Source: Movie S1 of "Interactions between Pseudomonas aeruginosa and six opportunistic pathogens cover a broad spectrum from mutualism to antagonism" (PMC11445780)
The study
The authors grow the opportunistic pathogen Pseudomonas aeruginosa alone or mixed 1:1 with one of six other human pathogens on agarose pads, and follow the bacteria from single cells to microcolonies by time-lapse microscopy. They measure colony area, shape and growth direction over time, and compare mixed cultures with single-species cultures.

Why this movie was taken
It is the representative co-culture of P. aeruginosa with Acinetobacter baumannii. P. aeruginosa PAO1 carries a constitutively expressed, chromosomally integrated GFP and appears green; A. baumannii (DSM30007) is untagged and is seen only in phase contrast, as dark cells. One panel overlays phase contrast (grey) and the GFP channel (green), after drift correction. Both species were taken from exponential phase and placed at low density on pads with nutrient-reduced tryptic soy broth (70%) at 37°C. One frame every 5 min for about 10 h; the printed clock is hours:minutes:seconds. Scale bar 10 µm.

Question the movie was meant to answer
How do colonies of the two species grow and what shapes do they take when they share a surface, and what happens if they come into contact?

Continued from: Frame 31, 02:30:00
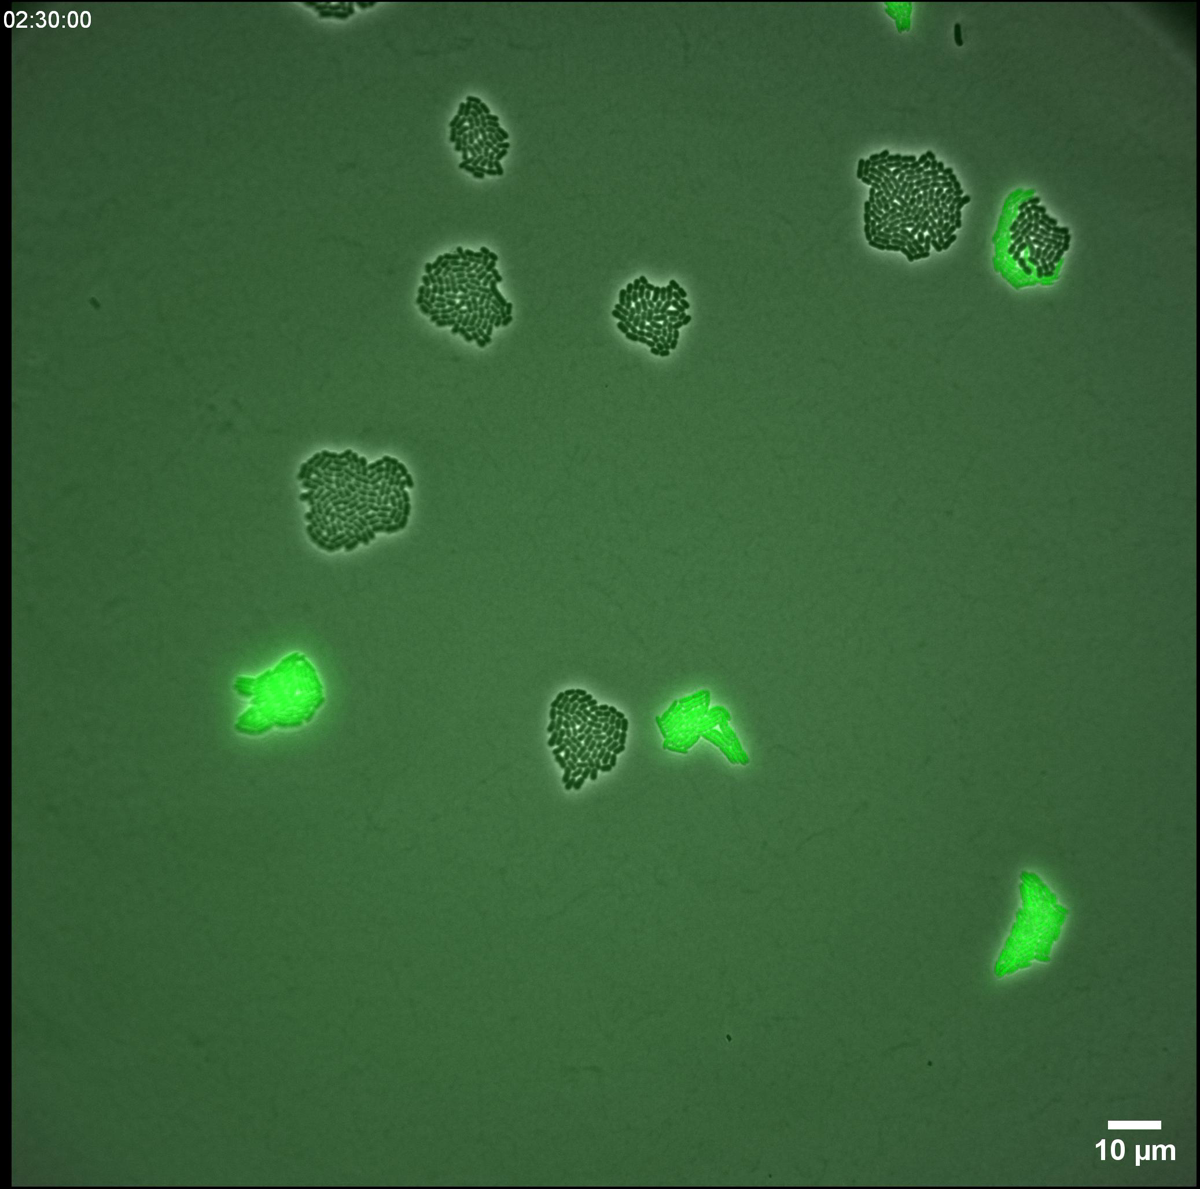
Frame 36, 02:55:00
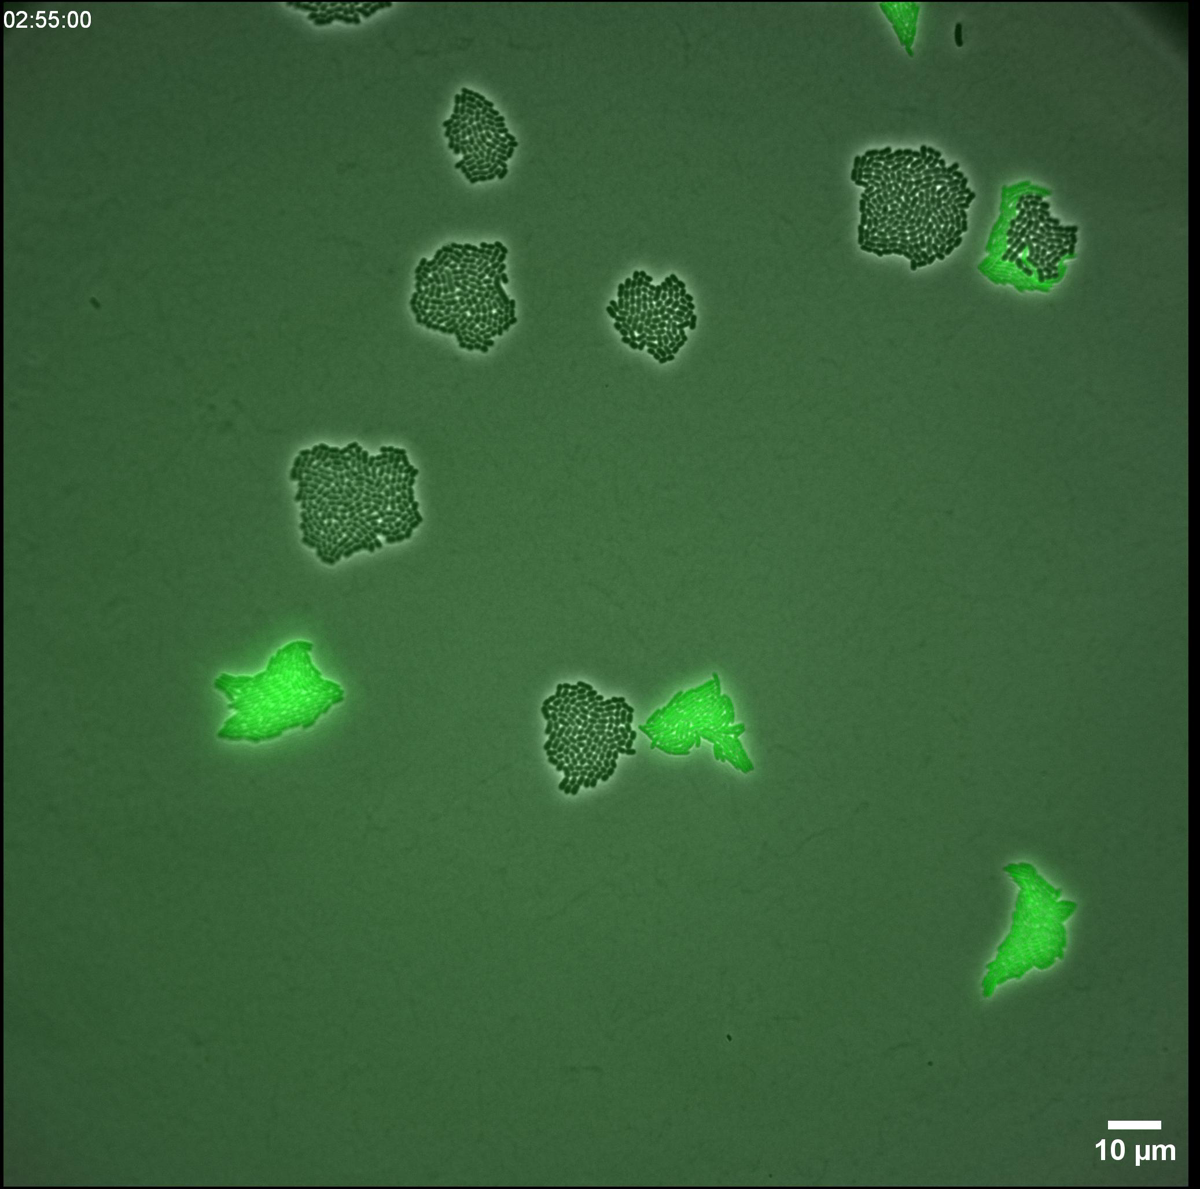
Growth of both species falters together, and A. baumannii loses its lead. Its isolated patches enlarge by about 35% in 25 minutes, against a doubling in the previous interval, and most of that comes in the first ten. P. aeruginosa slows too, but less, with colonies still gaining roughly half their area. Because even A. baumannii far from any P. aeruginosa slows, contact killing cannot be the general cause. Falling oxygen or a preferred nutrient, or a diffusible P. aeruginosa product, could explain it; without the monoculture, these cannot be separated. Tighter packing may also hide some growth.

The constitutive GFP of P. aeruginosa, which had brightened until about 02:30, now dims by a fifth to a quarter, although colony area still rises. Synthesis or maturation of GFP, which needs oxygen, has probably fallen behind growth.

P. aeruginosa puts its added length into corners: aligned rods advance as pointed wedges, turning the notched colony into a four-cornered sheet with a shallower cleft, while the kinked raft partly fills its bend. One wedge now lies within about a cell width of an A. baumannii patch. At the existing contact, P. aeruginosa extends a corner outward, and A. baumannii persists without visible lysis.

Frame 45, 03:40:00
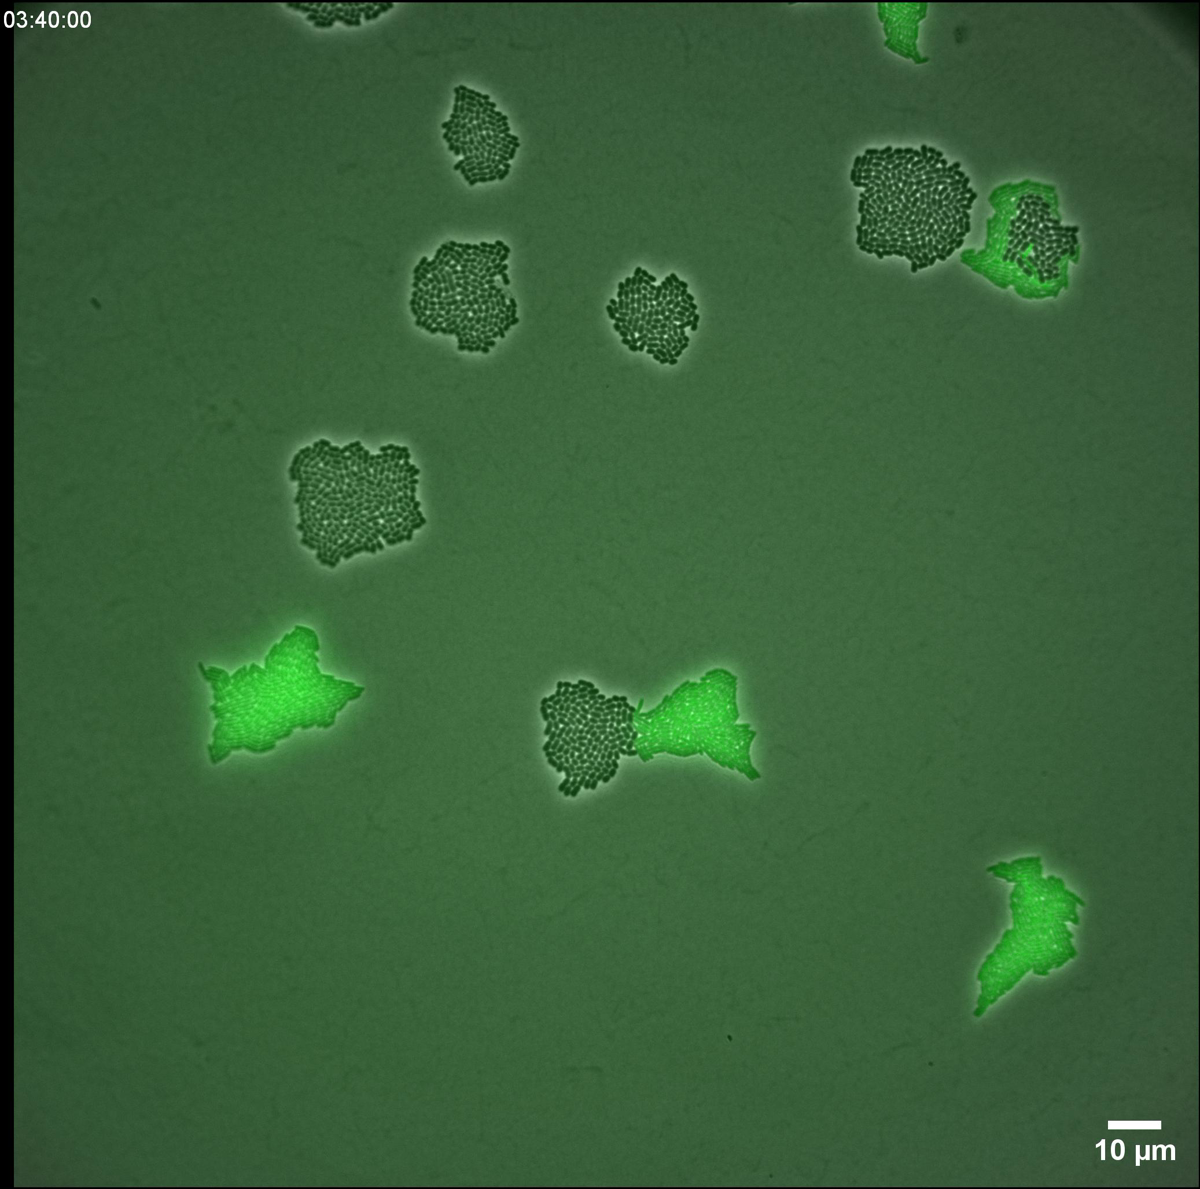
A. baumannii has almost stopped growing, while P. aeruginosa continues at a reduced pace. Over 45 minutes even isolated A. baumannii patches add only about 6–10% in area, nearly all before 03:20, whereas P. aeruginosa colonies gain 40–50%, doubling in about 80 minutes. The near-arrest hits touched and distant patches alike, so it does not depend on contact. Oxygen limitation is plausible, since A. baumannii is a strict aerobe and P. aeruginosa has high-affinity terminal oxidases; nutrient exhaustion or a diffusible P. aeruginosa inhibitor would also fit.

The surviving cell of the slow pair lyses in place: between 03:15 and 03:20 it loses its phase density, then fades to a granular ghost. P. aeruginosa is still some 6 µm away, so contact did not kill it; an existing defect, or less probably a diffusible toxin, could have.

The second contact forms at about 03:00–03:05. The P. aeruginosa wedge flattens into a broad face against A. baumannii, which is neither displaced nor visibly lysed, so the patch probably acts as a barrier that redirects growing rods sideways. Around the first-contact cluster the P. aeruginosa band thickens, and one corner comes within about 1 µm of the neighbouring large A. baumannii patch.

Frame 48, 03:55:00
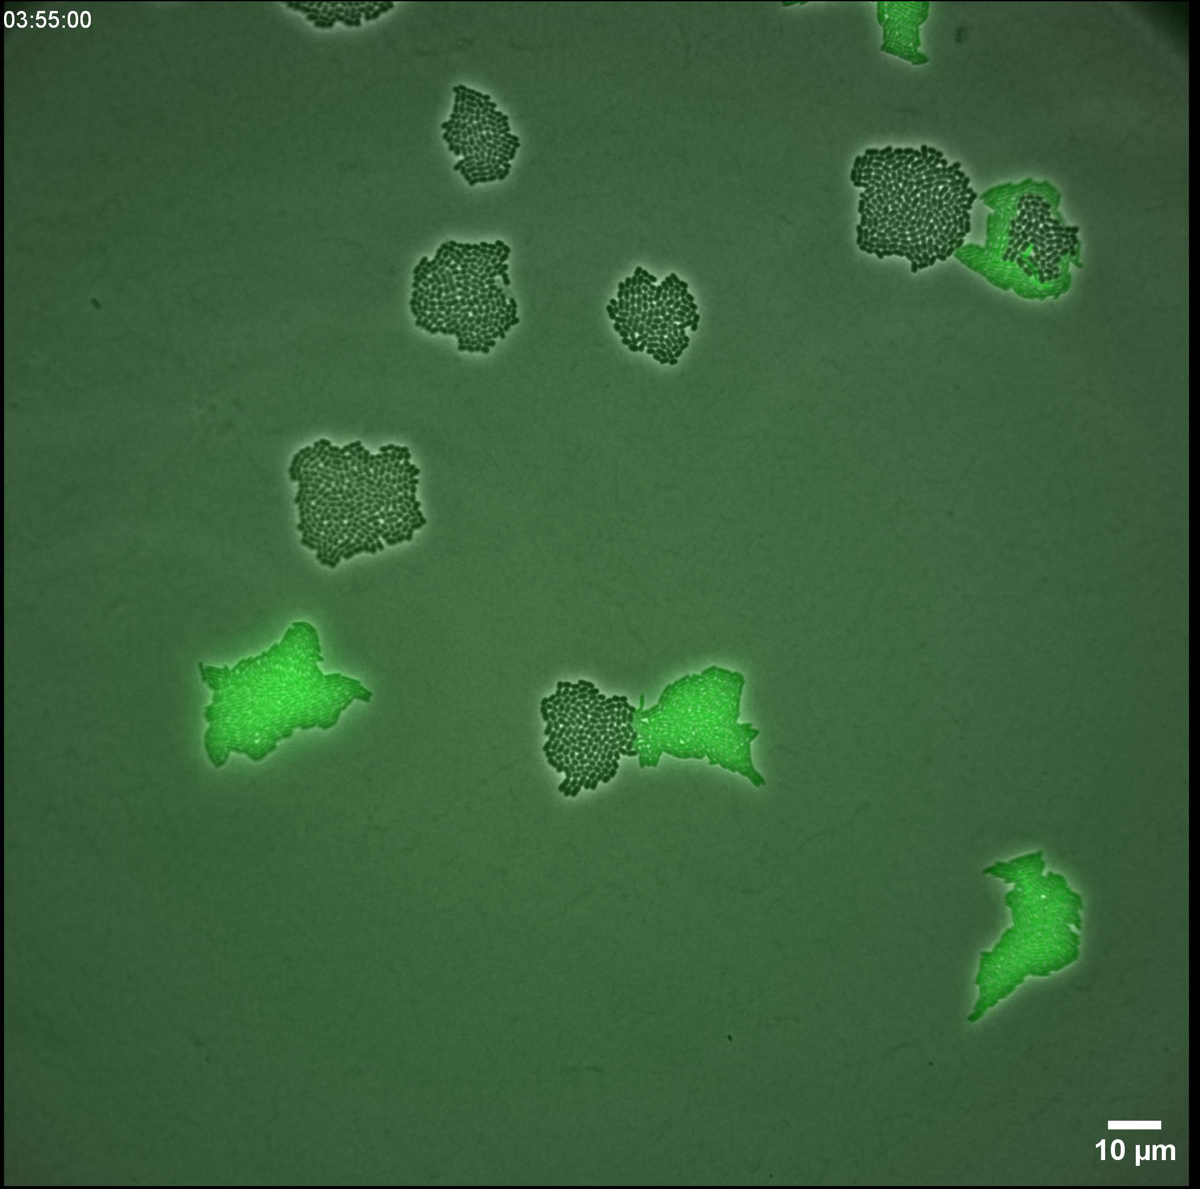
A. baumannii has now effectively stopped growing: over 15 minutes its patches, isolated or touched, keep the same outlines and cell arrangement with no measurable spread. Their cells stay phase-dark and in place, so this looks like growth arrest of intact cells rather than lysis, though phase contrast cannot show whether they are still viable. The cause remains open between oxygen or nutrient limitation and a diffusible inhibitor.

P. aeruginosa still grows, adding roughly 13–15% in area, which implies doubling in about 80 minutes. Its rods push mainly through the corners: the wedge tips of the free colonies advance by a micrometre or so, while the flanks bulge slightly.

At both contacts A. baumannii holds its ground. The P. aeruginosa corner growing from the first-contact band now touches the edge of the large A. baumannii patch and broadens there instead of entering it, leaving a strip of free surface enclosed between the two. At the second contact the shared border stays put while P. aeruginosa expands on its free sides. A static, cohesive patch would deflect growing rods this way.

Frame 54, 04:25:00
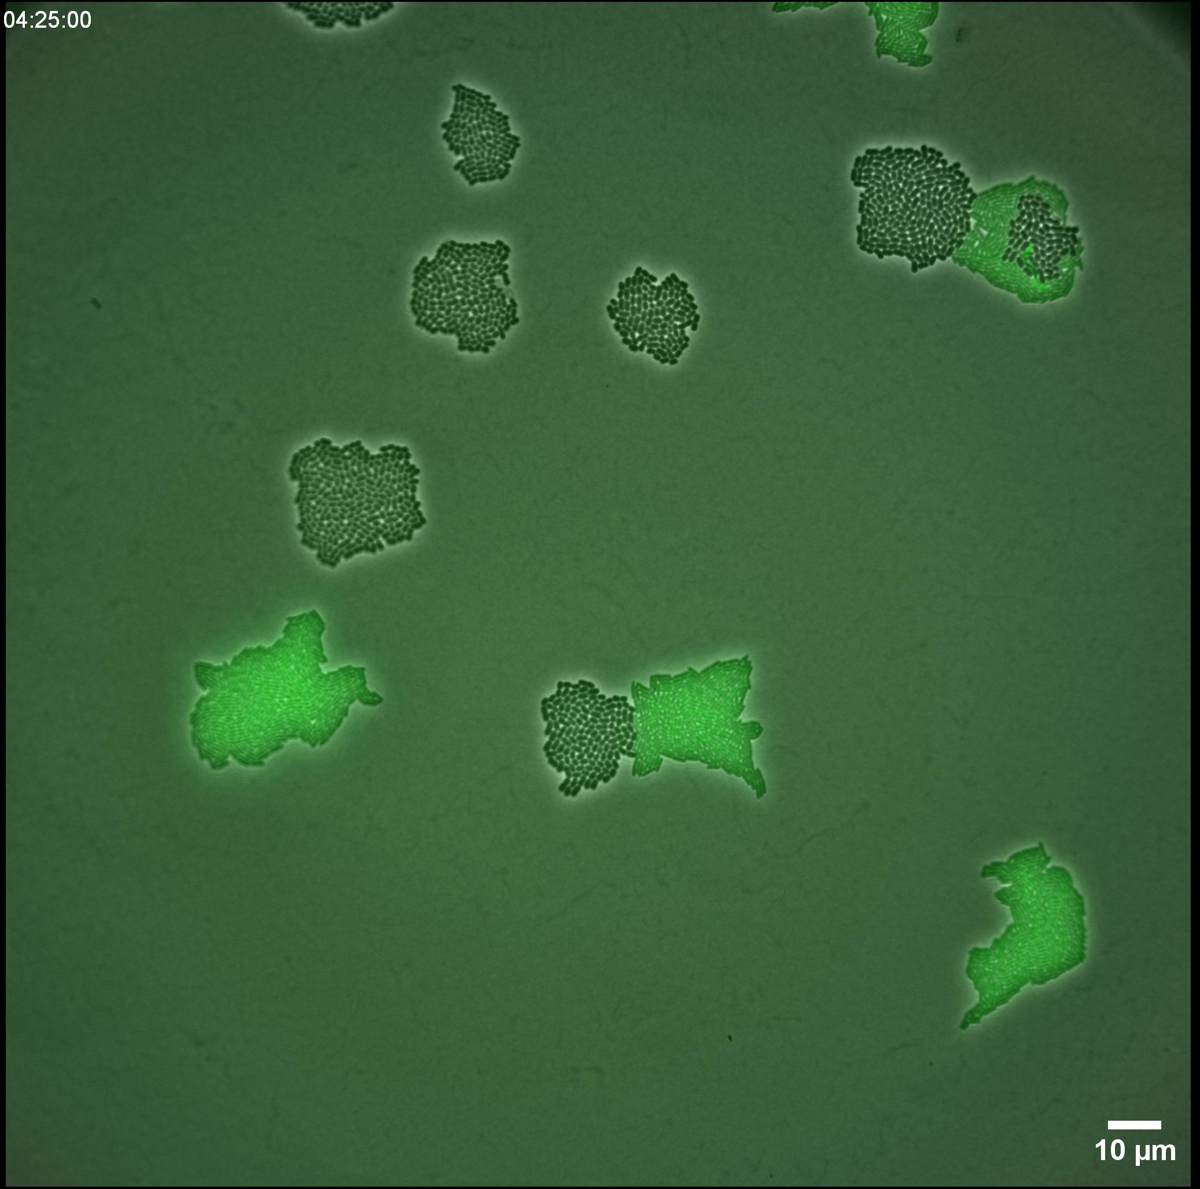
P. aeruginosa is now the only species visibly expanding, and part of its growth is closing the space between the species. Its colonies gain about 30% in area over 30 minutes, so doubling still takes about 80 minutes. A. baumannii patches keep their outlines and cell arrangement, whether touched or isolated, which supports a sustained arrest independent of contact.

The GFP of P. aeruginosa keeps dimming, but the total signal per colony stays nearly constant, so growing cells are probably sharing out a pool of protein that is no longer being topped up. Rods wedged among the A. baumannii cells at the first contact, which hardly grow, now stand out as brighter, as dilution predicts.

Around the first-contact cluster, P. aeruginosa fills most of the gap to the large A. baumannii patch, leaving only small holes. At the second contact, rods spread sideways and lengthen the shared front, probably because the immobile patch blocks forward growth. Neither patch is visibly displaced or lysed.

In the free colonies, bulging flanks add much of the area; one side tip of the formerly notched colony bends into a hook, consistent with buckling of a narrow file of elongating rods.

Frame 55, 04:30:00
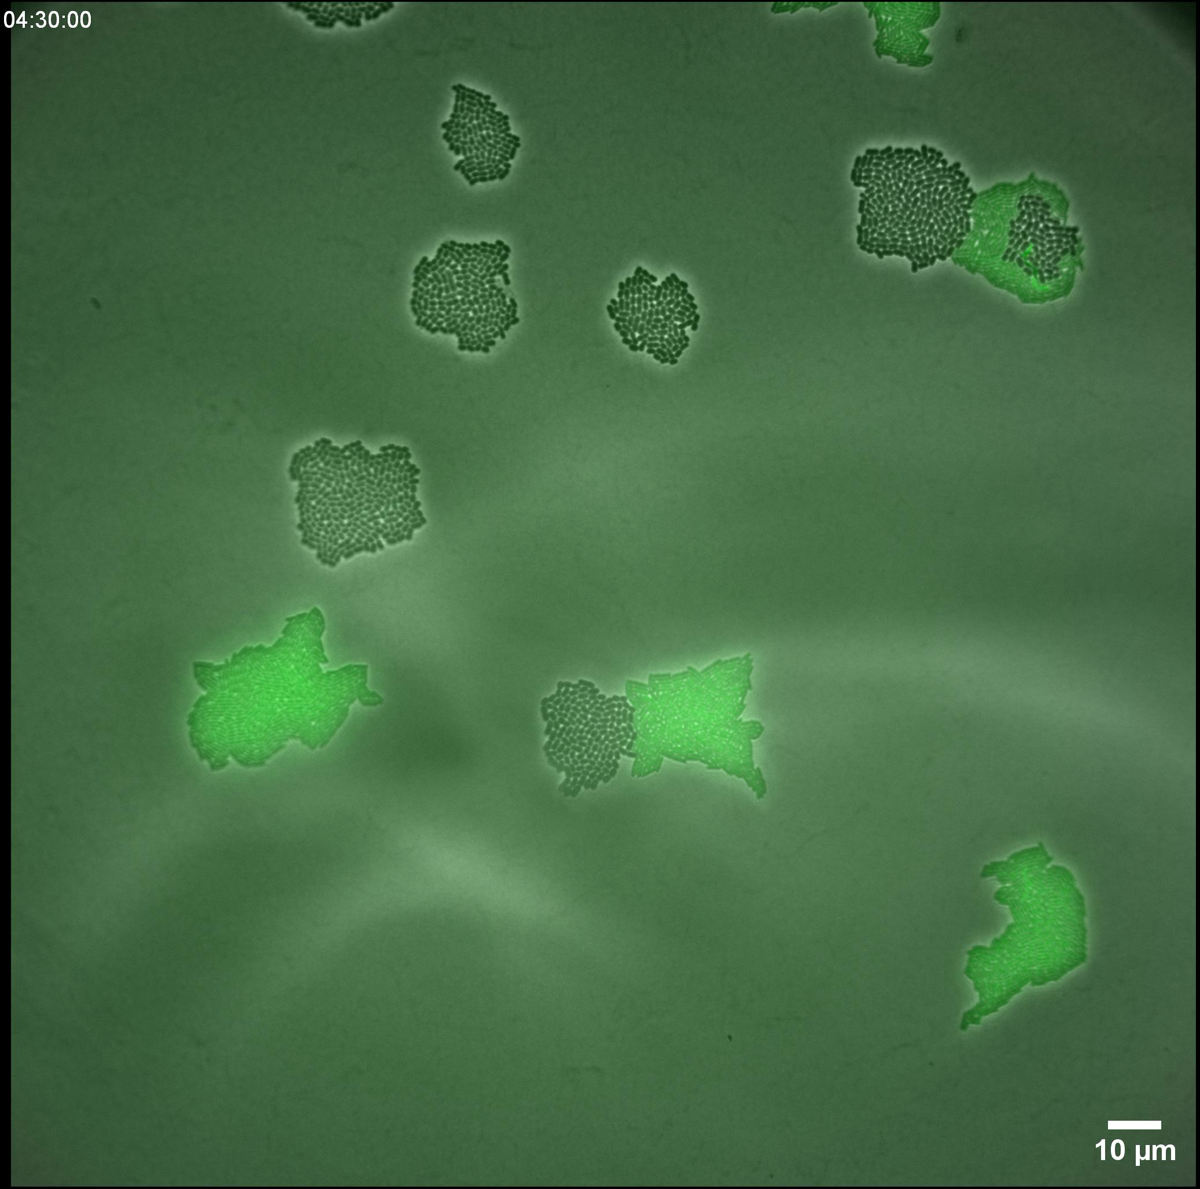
P. aeruginosa keeps creeping outward while A. baumannii stays arrested, and five minutes is too short to show a change in either rate. The free P. aeruginosa colonies gain only about 3–4% in area, as a doubling time near 100 minutes would predict, and their flanks bulge slightly.

The clearest local movement is at the second contact, where the upper end of the P. aeruginosa front splays about a micrometre toward and over the shoulder of the A. baumannii patch, while the shared border stays put. Growing rods are probably being deflected around an immobile obstacle, so the front may begin to wrap the patch, as it did around the first-contact cluster.

A. baumannii keeps its outlines and cell arrangement at both contacts and in isolated patches. Its paler cells at the second contact are not evidence of lysis, because a passing haze also lightens the surrounding field and the brighter GFP there is equally unreliable.

